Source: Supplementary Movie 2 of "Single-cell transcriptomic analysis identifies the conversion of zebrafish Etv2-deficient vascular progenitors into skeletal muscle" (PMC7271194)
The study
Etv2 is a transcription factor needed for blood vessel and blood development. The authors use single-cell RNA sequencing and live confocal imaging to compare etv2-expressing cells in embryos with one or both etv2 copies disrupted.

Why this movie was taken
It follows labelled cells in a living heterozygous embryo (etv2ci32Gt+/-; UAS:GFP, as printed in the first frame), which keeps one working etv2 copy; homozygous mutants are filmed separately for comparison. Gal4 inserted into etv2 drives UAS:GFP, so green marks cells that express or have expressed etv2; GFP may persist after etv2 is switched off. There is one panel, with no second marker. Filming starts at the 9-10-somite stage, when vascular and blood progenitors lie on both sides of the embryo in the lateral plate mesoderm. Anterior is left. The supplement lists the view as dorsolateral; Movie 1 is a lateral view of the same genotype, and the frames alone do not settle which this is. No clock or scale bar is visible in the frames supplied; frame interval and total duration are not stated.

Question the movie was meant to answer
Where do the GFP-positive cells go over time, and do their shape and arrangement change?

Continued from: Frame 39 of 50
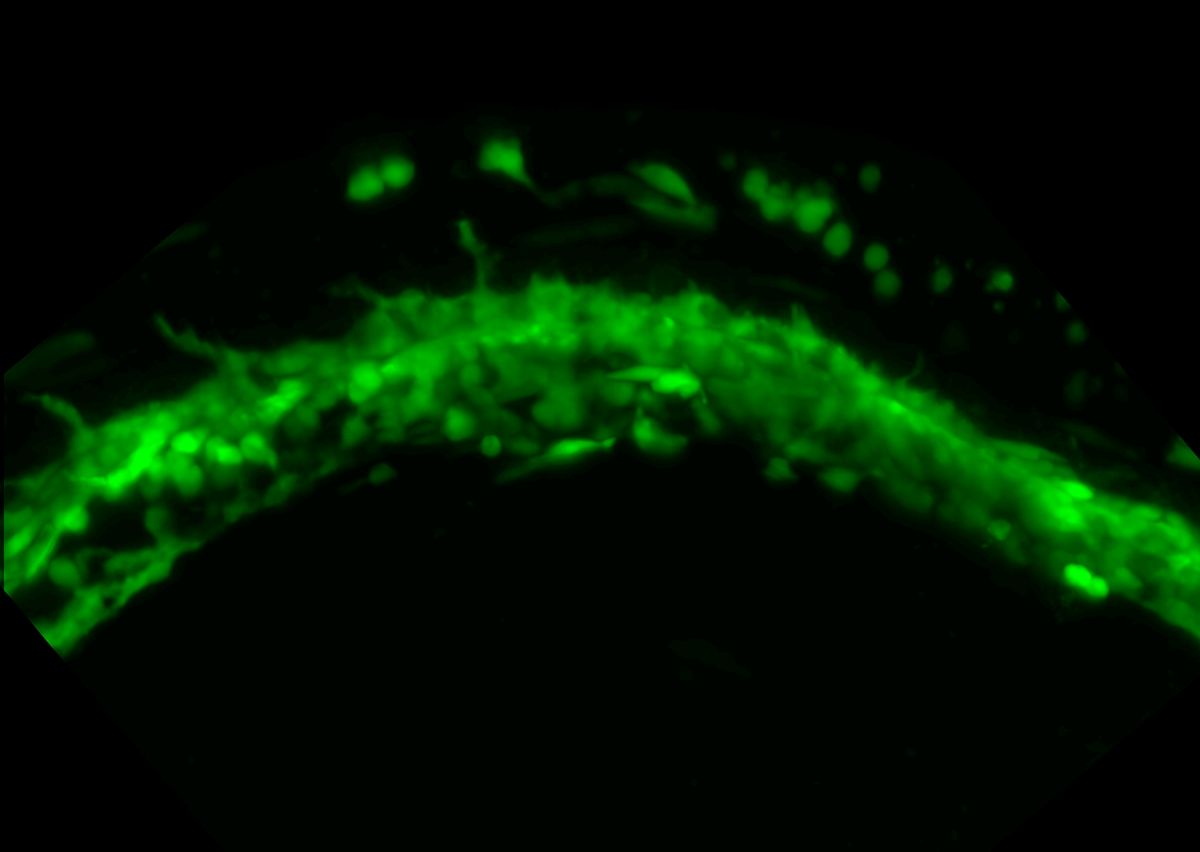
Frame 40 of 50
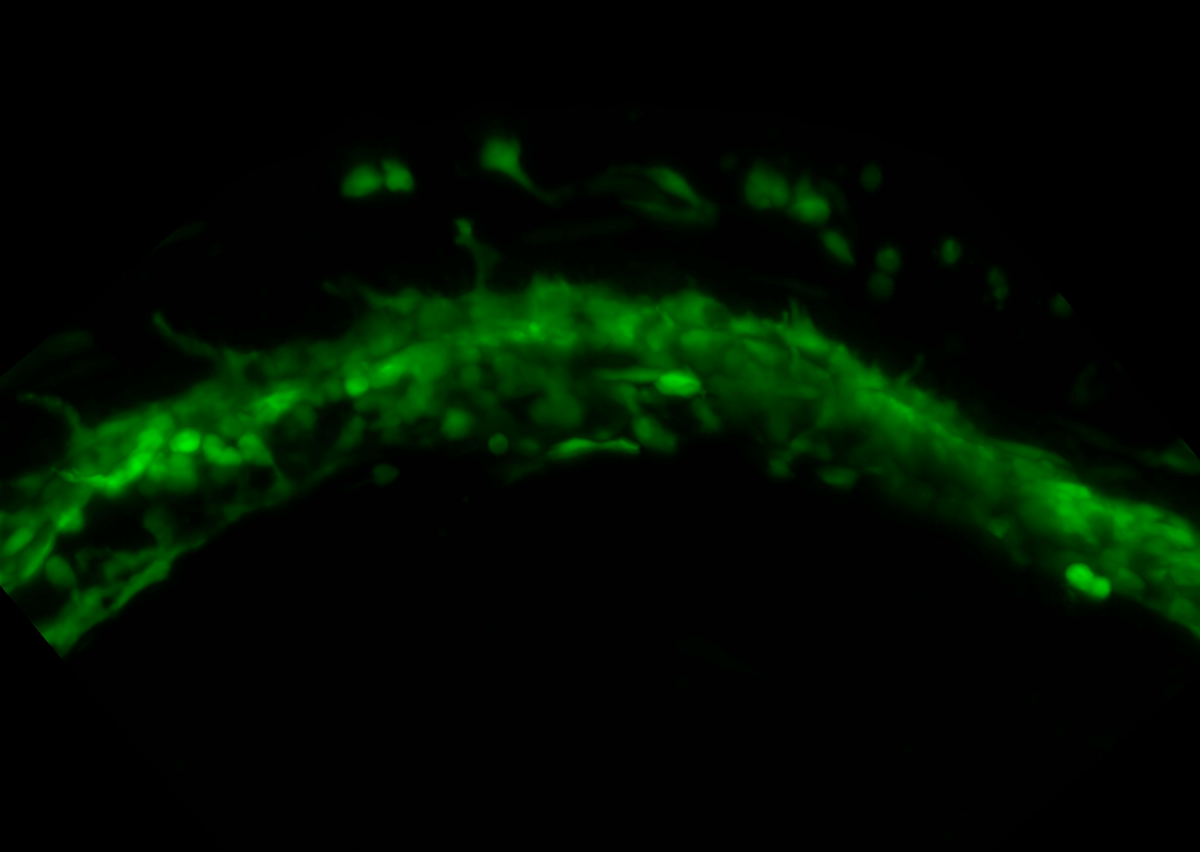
The cells beneath the axial vessel are remodelling faster than the vessel itself, as expected of loosely attached cells still crawling or finding partners. The axial spindle kept its body in place while its tailward end reached further and its headward end faded, suggesting protrusion along the vessel's underside; its narrow waist could instead mark a second cell joining it. Just behind it, a crescent-shaped cell pulled in its curved arm and became a compact oblong, and the bright cell above smoothed from an angular shape into an oval. Actin-driven extension and retraction probably underlie these changes, but they do not reveal vein or blood fate.

The band and its sprouts hold their positions. The forked stalk did not lengthen measurably, while the spikes farther back look slightly more finger-like, fitting filopodial probing. The posterior lobes remain paired. Dorsally, some separated cells touched again and one elongated, so their contacts are labile. GFP dims everywhere at once, so this is unlikely to mean etv2 switched off.

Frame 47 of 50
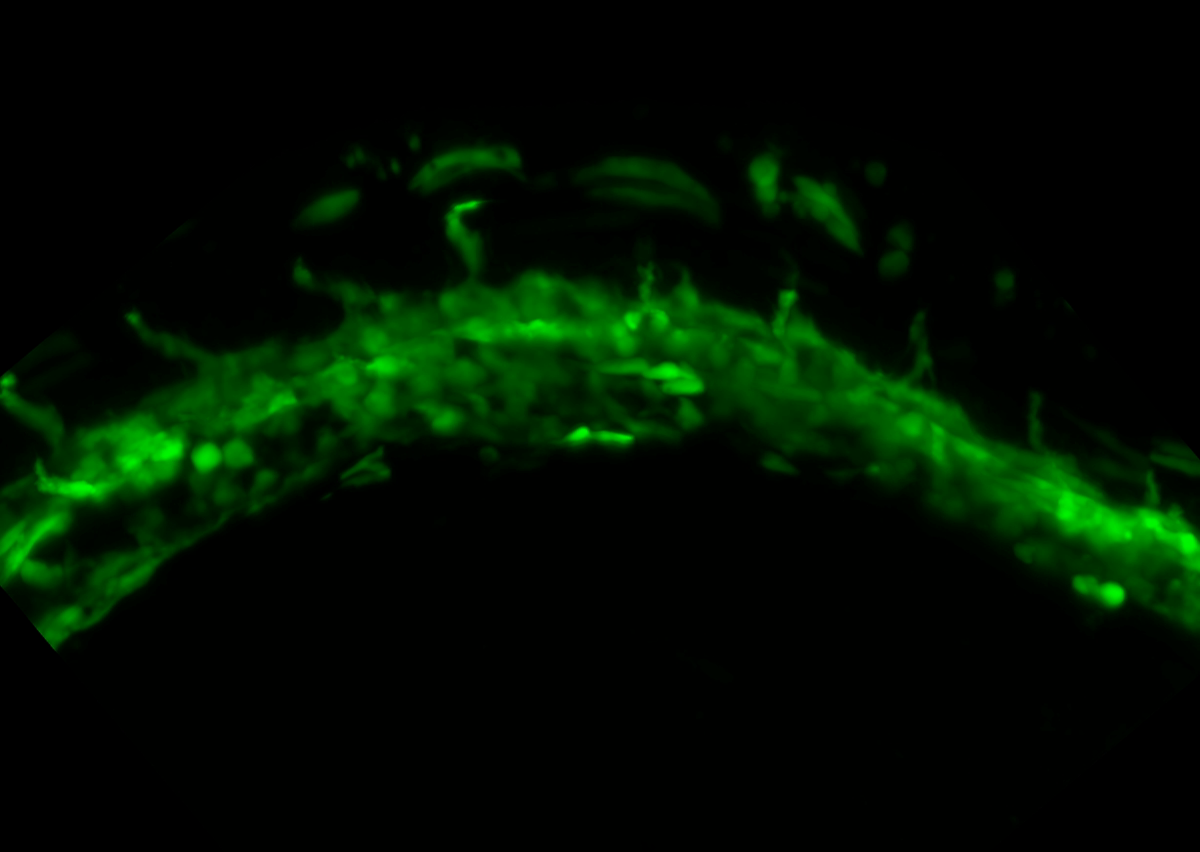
The axial vessel is now sprouting along most of its visible length. New projections rise from its dorsal edge, first in mid-trunk and then nearer the tail, continuing the head-to-tail sequence. Their regular spacing, narrowing gradually toward the tail, matches one sprout per somite, which strengthens the intersegmental reading. In other zebrafish work, Vegf promotes sprouting while semaphorin-plexin signals restrict where intersegmental vessels grow (PMC8412281). The forked sprout thickened and lengthened modestly as its tip bent tailward, so its leading cell is probably steering as well as extending.

Several more dorsal cells changed from round or teardrop-shaped to long spindles along the trunk, including the one with the long process, which strengthens the muscle-fibre reading. Some etv2-lineage or reporter-expressing cells may be differentiating as skeletal muscle, although no muscle marker confirms it; in this study's homozygous mutants, many labelled cells are reported to become myocytes. One of the touching pair broke into small fragments, probably dying, while the other elongated.

Below the vessel, a compact cell spread into a branched shape, consistent with crawling. The tailward of the paired posterior lobes, earlier the dimmer one, became the brighter, but they stayed together, so division remains unconfirmed.

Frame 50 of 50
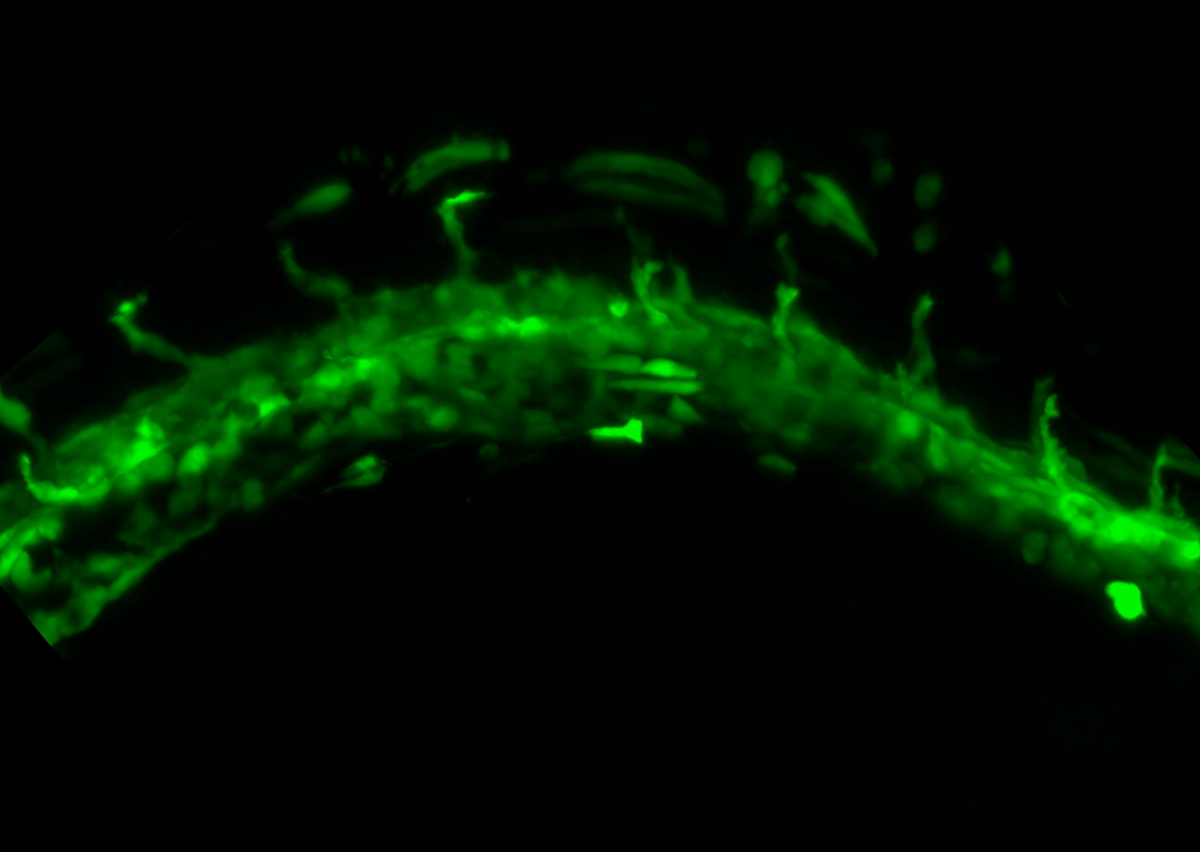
The axial vessel's sprouts are maturing from single projections into multi-part stalks. In the posterior trunk, a brighter, spiky cell rose from the vessel beside a dimmer sprout that barely moved, nearly matching its height within about two frames. It could be a stalk cell following its leader, or the partner sprout from the opposite side overlapping in depth; zebrafish intersegmental vessels form in left-right pairs. The last visible sprout also lengthened. Faint extensions now lie above two mid-trunk sprouts, while the forked one gained little height.

Inside the vessel, a lobed bright cell gave way to parallel thin profiles along the axis, consistent with endothelial flattening, though no lumen is established. On the underside, another bright cell shortened at its headward end and broadened tailward, suggesting crawling. The paired posterior lobes separated, then formed one compact body, so my division reading is weaker; overlap remains possible. The spindle-shaped dorsal cells persist, still fitting muscle.

With one working etv2 copy, labelled cells have thus gone from lateral stripe to axial vessel to sprouts.

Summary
Etv2 starts the endothelial programme and supports blood formation; migration, adhesion and guidance cues then turn scattered progenitors into vessels. Times are frame numbers, because the interval is unknown. At frame 1 labelled cells formed one lateral plate cord, with fainter cells on the far side. By frame 8 cells near the head were leaving it, and by frame 14 a second row, probably the dorsal aorta forming at the midline, ran along much of the trunk. Bridges linked the rows at frame 18, when hazy cells, probably from the opposite stripe and arriving in spaced columns as if between somites, had merged with the anterior band. By frame 28 the lateral stripe had thinned and broken, and most trunk cells lay in one thick band. Sprouts rose from its dorsal edge by frame 35, first in the anterior trunk and then tailward. By frame 50 several were regularly spaced, some bent or branched, fitting intersegmental vessels. Cells within the band lengthened along the axis, while rounded cells persisted beneath it, of unresolved vein or blood fate. Dorsally, a few cells fragmented and others became long spindles.

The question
The movie answers this clearly for the population and partly for individual cells. GFP-positive cells moved from the lateral stripe (frame 1), through a bridged two-row stage (frames 14–22), into one axial band (frame 28), then into dorsal sprouts (frames 35–50). Cells that began rounded and packed became bridging, spindle-shaped or sprouting, though some stayed round. Dense packing and overlap in depth prevent tracing most cells to a final place, and without further markers artery, vein and blood cannot be separated. Lumen and blood flow were not established. The heterozygote alone cannot show which behaviours require Etv2. In the study's dorsolateral mutant movie, labelled cells also start inward but stay in ragged clusters, with no regular row of sprouts and many more fibre-like cells, so a coherent band and sprouting probably depend on Etv2; that is one embryo.

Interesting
First, dim trunk-aligned spindles lay dorsal to the band by frame 28, and several round dorsal cells joined them by frame 50. Some etv2-lineage cells may become skeletal muscle even with one working copy. A few similar fibres appear in the other heterozygote movie and many in the mutant, where the authors describe myocytes. I am fairly confident of muscle-like shape, less so of origin, since the reporter could switch on ectopically. Photoconversion at frame 1 stages, myosin staining and etv2 in situ would test this.

Second, the stripe thinned, broke and largely joined the band (frames 22–28). Late-joining cells may favour vein or blood over artery. The movement is fairly certain, the fate a guess. Photoconverting late leavers and then staining arterial, venous and blood markers would test it.

Third, a bright cell in the anterior network probably divided between frames 9 and 10: one product rejoined the strand, the other stayed round and free, reaching the band's underside by frame 35. The two may have taken vascular and blood fates, which is a guess. Nuclear labelling with endothelial and blood markers would test it.

